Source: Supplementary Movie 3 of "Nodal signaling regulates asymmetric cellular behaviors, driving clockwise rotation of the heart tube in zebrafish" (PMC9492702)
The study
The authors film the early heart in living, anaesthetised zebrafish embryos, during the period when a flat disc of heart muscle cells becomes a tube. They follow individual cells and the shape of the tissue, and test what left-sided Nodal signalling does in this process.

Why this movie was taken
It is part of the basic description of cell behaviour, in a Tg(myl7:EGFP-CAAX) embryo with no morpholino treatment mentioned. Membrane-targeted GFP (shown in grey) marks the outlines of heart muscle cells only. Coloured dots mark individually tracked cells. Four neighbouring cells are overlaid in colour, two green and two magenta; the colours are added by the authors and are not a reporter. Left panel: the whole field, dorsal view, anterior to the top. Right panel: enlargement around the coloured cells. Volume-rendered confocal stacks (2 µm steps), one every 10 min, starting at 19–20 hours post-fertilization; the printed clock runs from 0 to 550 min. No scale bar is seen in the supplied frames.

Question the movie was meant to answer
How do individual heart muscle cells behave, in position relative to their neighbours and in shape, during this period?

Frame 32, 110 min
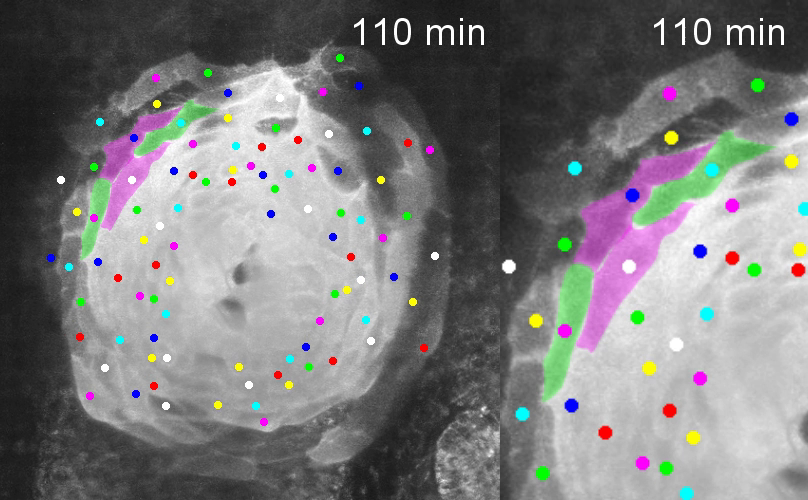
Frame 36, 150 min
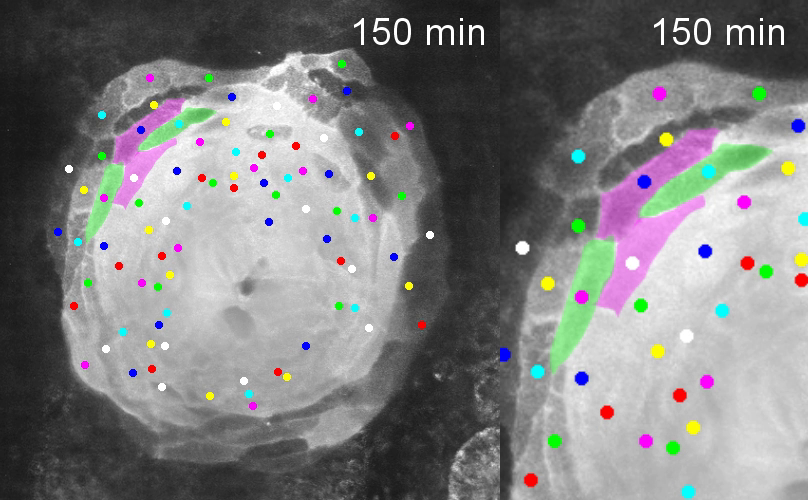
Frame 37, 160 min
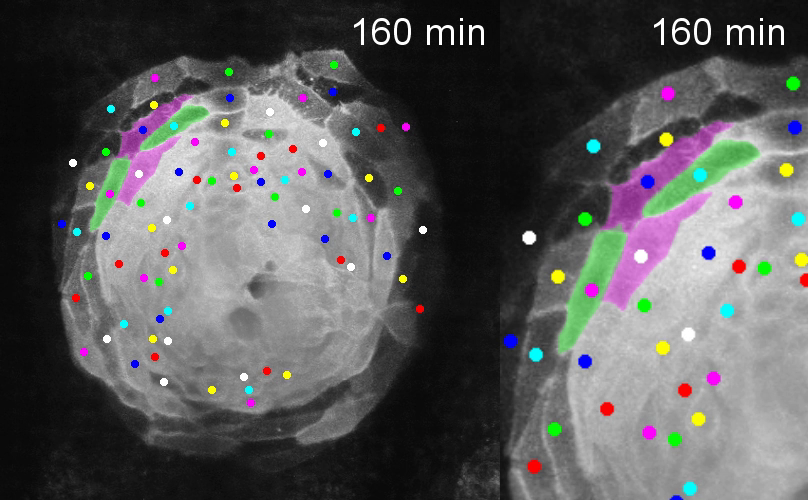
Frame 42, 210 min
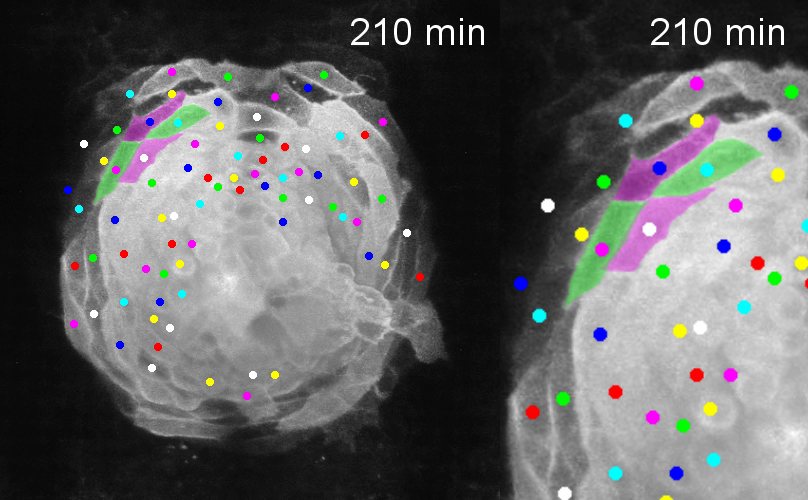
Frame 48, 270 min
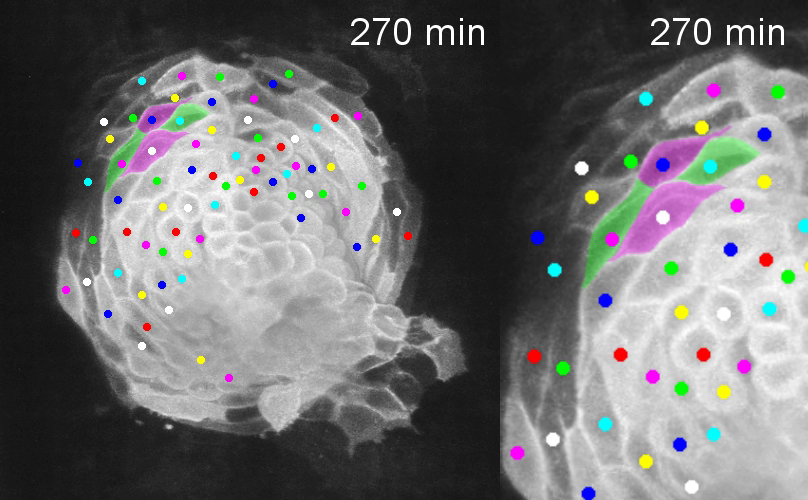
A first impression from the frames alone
Membranes converge on a bow-tie pinch before the right posterior rim protrudes. Seen: membranes cross at a focal pinch at 160-180 min. By 200-210 min a cluster bulges there, and slender right-flank cells run toward it. Known: right-sided involution has been described during zebrafish heart tube formation. Inference: a local contractile focus may gather the rim and start its folding, rather than the whole right margin rolling under evenly. Passive buckling as the disc compacts is the main alternative.

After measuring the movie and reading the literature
Heart rim narrows where it folds under
In one zebrafish embryo, cell outlines meet at a narrow point on the right rear edge of the early heart near where that edge turns under, but the movie cannot show when the point forms or that it pulls neighbouring cells in.

The tests that would settle the mechanism, optical sections, a myosin reporter and ablation, cannot be run on this movie. My own motion test for gathering also turned out to be non-specific. Cause therefore stays open.

As the flat heart disc of a zebrafish embryo becomes a tube, its right side rolls under. The first reader saw membranes meet at a bow-tie on the right posterior rim at 160-180 min and suggested a contractile focus that gathers the rim and starts the fold.

The bow-tie is there, once, in frames 37-39: membranes fan into one node and a triangular cell opens outward, followed by a ragged protruding cell and tapering flank cells. Its start cannot be dated. Between frames 36 and 37 the yolk background drops from 84 to 24 and the disc from 176 to 139, and the match to the frame-38 shape jumps from 0.47 to 0.83. A faint outline is already visible in frames 35-36.

No gathering is visible: 0 of 76 tracked cells approach the moving node from frame 37 to 43. But all 76 recede, even 26 of 26 on the far left, because the node itself moves outward. With the node held fixed, right-flank cells split 2 receding, 2 approaching and 2 unchanged; most movement is toward the midline, and only 2 of 6 move clearly anteriorly. This neither shows nor excludes contraction.

Related shapes occur in 2 of 3 other embryos, a clear waist in only 1. A spaw morphant has waists on both sides; an uninjected embryo has a ridge and then a point. The right heart of a cardia bifida embryo has none. Movie 4 is the same embryo.

The likeliest account, about 65%, is a corner of the known involution fold. The roof edge runs to the node, and the outside cells become the fan at the base of the tube, left uncoloured by the authors in Figs. 5a and 7b. New GFP-positive cells are reported to join the arterial pole. Layering and cell identity are inferred.

The source reports right involution and hidden right-sided cells. The figures opened, 2, 3, 5, 7 and part of 4, do not point out the waist. A review describes the right-sided involute; Rohr et al. 2008 was not opened and may show more. What remains new is a local shape, not a mechanism. Optical sections of frames 30-40 from the raw stacks are the next step.

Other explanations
1) Local contractile focus that starts folding (first reader). For: converging membranes, tapering cells. Against: 0 of 76 cells approach the moving node, though that test is non-specific; with a fixed node 2 of 6 flank cells approach; no visible tightening; onset hidden; no force readout. About 10%, not excluded.
2) Outer cell as a fixed or crawling anchor that stretches flank cells. For: ragged edge, outward movement while neighbours stay or move toward the midline. Against: no force data. About 17%, and compatible with the fold corner.
3) Overlap in projection with no real neck. For: rendered 2D view, gamma changed. Against: contiguous cells are resolved at the neck by frames 43-46, and related shapes occur in 2 of 3 other embryos. About 8%.
4) Display artefact: explains the sudden appearance, not the structure, which persists.

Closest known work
Nearest opened: PMC9492702 (source): same embryo and same event, right involution and cells added at the arterial pole; the narrow waist is not described in what I read. PMC8230053 (review, opened by keyword): the cone apex tilts right, making an involute on the right, and phosphorylated myosin light chain is enriched on the right; no focal pinch in the passages. What is left as new is only the local shape: one narrow waist with an outward-moving cell. Rohr et al. 2008 (asymmetric involution) is the likely closest original, seen only as a citation, not opened, so it may already show this. PMC5962599 (opened by keyword): tbx1 reporter sheath trailing at the prospective arterial pole at 22-23 hpf; different marker. PMC12539208 (opened by keyword): live actin-rich protrusions during jogging, with emphasis on left-sided migrating cells. PMC10560569 (opened by keyword): Wnt9 and tube assembly; no pinch found. PMC5986786, PMC5379109: abstracts in search only.

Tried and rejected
Recession of flank cells as evidence against gathering: 4 of 4 hand-followed cells receded, but the control showed 76 of 76 cells recede, so it is non-specific and I withdraw it as a refutation. My earlier statement that flank cells travel anteriorly holds for only 2 of 6. Movie 1: 5 of 5 cells above and 4 of 6 below the ridge recede from its moving position, 2 of 6 below approach; same caveat. Onset timing: masked by the display step. Template matching loses discrimination from frame 40. Automated neck width: too noisy. Movie 4 as a repeat: same embryo.

